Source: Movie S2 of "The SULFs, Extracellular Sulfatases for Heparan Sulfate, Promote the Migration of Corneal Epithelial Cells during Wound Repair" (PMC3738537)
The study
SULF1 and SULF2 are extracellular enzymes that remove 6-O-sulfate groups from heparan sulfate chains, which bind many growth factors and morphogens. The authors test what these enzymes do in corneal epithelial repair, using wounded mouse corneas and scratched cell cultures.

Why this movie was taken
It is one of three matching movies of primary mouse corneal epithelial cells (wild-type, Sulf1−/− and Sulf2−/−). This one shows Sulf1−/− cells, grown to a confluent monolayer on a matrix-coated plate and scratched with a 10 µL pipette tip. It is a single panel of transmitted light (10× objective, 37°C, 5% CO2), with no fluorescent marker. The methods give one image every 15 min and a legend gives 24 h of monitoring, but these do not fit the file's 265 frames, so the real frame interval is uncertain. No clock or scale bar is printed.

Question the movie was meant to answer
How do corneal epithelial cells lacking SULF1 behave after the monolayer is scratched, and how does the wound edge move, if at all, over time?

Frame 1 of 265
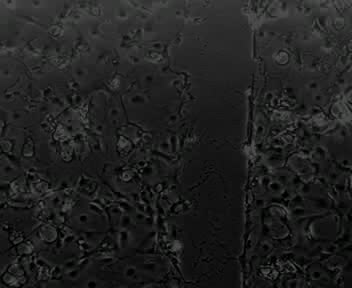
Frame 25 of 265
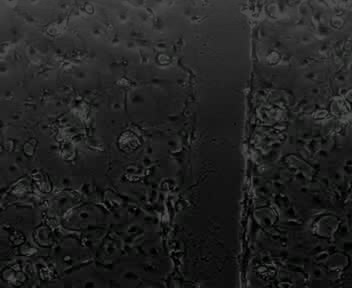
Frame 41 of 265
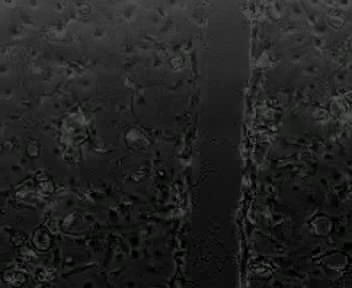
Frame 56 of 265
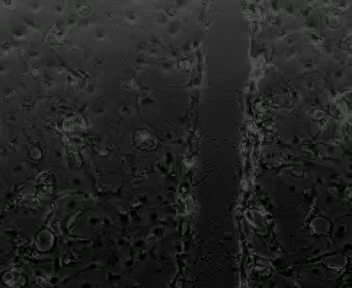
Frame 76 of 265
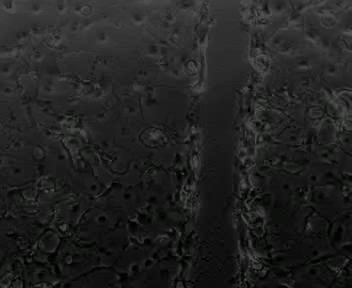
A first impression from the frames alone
The first bridge arises where a large arc-lined body behind the rim had been carried up against it. A rounded profile with curved internal lines lies a little behind the rim at the start, shifts toward it, and is pressed against it by about frames 41-56. The rim then bulges beside it, and by frames 114-144 a shell-like body with converging lines sits directly behind the leading tip that reaches the other sheet. The site of first contact may thus be set early by a follower pushing or breaching the folded rim, not by a leader cell chosen at the edge. That causal link is a guess, since the body's identity through the softened frames is uncertain.

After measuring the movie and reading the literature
Moving cell mass precedes a wound-rim bulge
In one scratched sheet of mouse corneal cells, a large rounded structure moved up behind the stalled wound rim just before the rim bulged there, and the first bridge later formed slightly higher up, but whether the structure caused either step cannot be told from the movie.

Whether the body causes the bulge or the bridge is untested: nothing was ablated and there is no force or height signal. The one predictive test that could be run, early follower inflow against later rim advance, found nothing in this movie or in wild type and was positive only in Sulf2-/-.

What is seen is narrower and solid. The right sheet keeps a thick, almost stationary rim while tissue behind it moves inward: over frames 5-35, points 25 px behind move a median 11.8 px and the rim 2.0 px. The arc-lined body is one object, followed in successive images and joined forward and backward by optical flow, with round-trip errors of a few pixels.

It moves about 10 px toward the rim by frame 25, when the adjacent rim has bulged about 1 px. The bulge reaches 3.7 px at frame 45 and holds near 4.2 px to frame 95. The proposed refutation, a rim that advances before the body arrives, is not met, although bulging overlaps the final approach.

The bridge is a second step. From frame 95 to 130 rim material 10-25 px higher advances 13.3 px, the rim beside the body 8.5 px, and different parts of the body 5.3-9.7 px. A thin line, probably a lamella front, lies ahead of the rim by frame 100. The tip therefore leads in this phase. The rows where it forms had low early inflow, and the opposite sheet is also advanced there.

Across three movies the evidence is mixed. The strongest inflow peak lies within 12 px of the largest early bulge in 3 of 3, which favours a link between inflow and bulging. Both were measured over nearly the same interval, and flow smoothing can couple them. Against sufficiency, 7 of 11 inflow peaks have no bulge, including 4 of 5 in this movie. By eye, first contact lies away from the early bulge in wild type and probably in Sulf2-/-. One movie per genotype allows no genotype claim.

The paper reports edge speeds and gap closure only; the other scratch figures opened are of another cell line. The nearest opened work, PMC6110746, already shows follower activity preceding leaders, with followers pulling. What remains is one instance in which a follower body preceded a rim bulge beside the later contact: a reason to ablate such bodies in new scratches, not evidence that they choose the bridge.

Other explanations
1. The body pushes or breaches the rim and by itself sets the contact site: 0.15. For: order, and 3 of 3 co-location of strongest inflow with largest early bulge. Against: 7 of 11 peaks without bulge; plateau while body and rim kept closing; the later tip is 10-25 px higher, at low-inflow rows, and outruns the body; contact elsewhere in WT and probably Sulf2-/-.

2. Weak or early-protruding rim plus an advanced left sheet sets the site, body passive: 0.2. For: left sheet advanced there; early and later rim advance correlate, rho 0.58. Against: circular-shift p 0.33, and the body moved before the bulge.

3. Followers pull on a future leader, as in MDCK: 0.05; not testable without force data. Early shortening of the body-rim distance looks like compaction.

4. Mistaken identity or codec artefact: 0.05. Against: forward and backward tracks agree within a few px.

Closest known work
PMC6110746 (opened in passages): in MDCK margins, with biphasic leader emergence also seen in scratches, cells 2-6 layers behind future leaders show raised traction and tension before leaders appear, and followers pull on the future leader. Same: activity behind the margin precedes local outgrowth. Differs: tension measured there; here inward compaction behind a thick rim, no force data, primary corneal Sulf1-/- cells, one event. Left as new: only this one described instance.

PMC13404738 (abstract only): gap closure in MEC1 monolayers driven mainly by growth-mediated compressive stress; tissue-scale, no contact site.

PMC4660216 (abstract only): cells further back take part in skin re-epithelialization through ephrin-B signalling; no contact-site claim.

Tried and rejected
Texture-threshold edges were fooled by debris; a scan-out edge finder failed after about frame 100; arrival maps were swamped by compression after about frame 45. The near-flank bulge index of a check was replaced by far flanks, which withdrew my statement that the bulge stays flat to frame 130. Rim tracks at y71-79 ran backward, a tracker failure, so the y55 and y91 inflow peaks' neighbourhood values are not used. Raw correlation p values were dropped because rows are not independent. A possible faint front at f55-70 is too compressed to use. No real time was assigned.

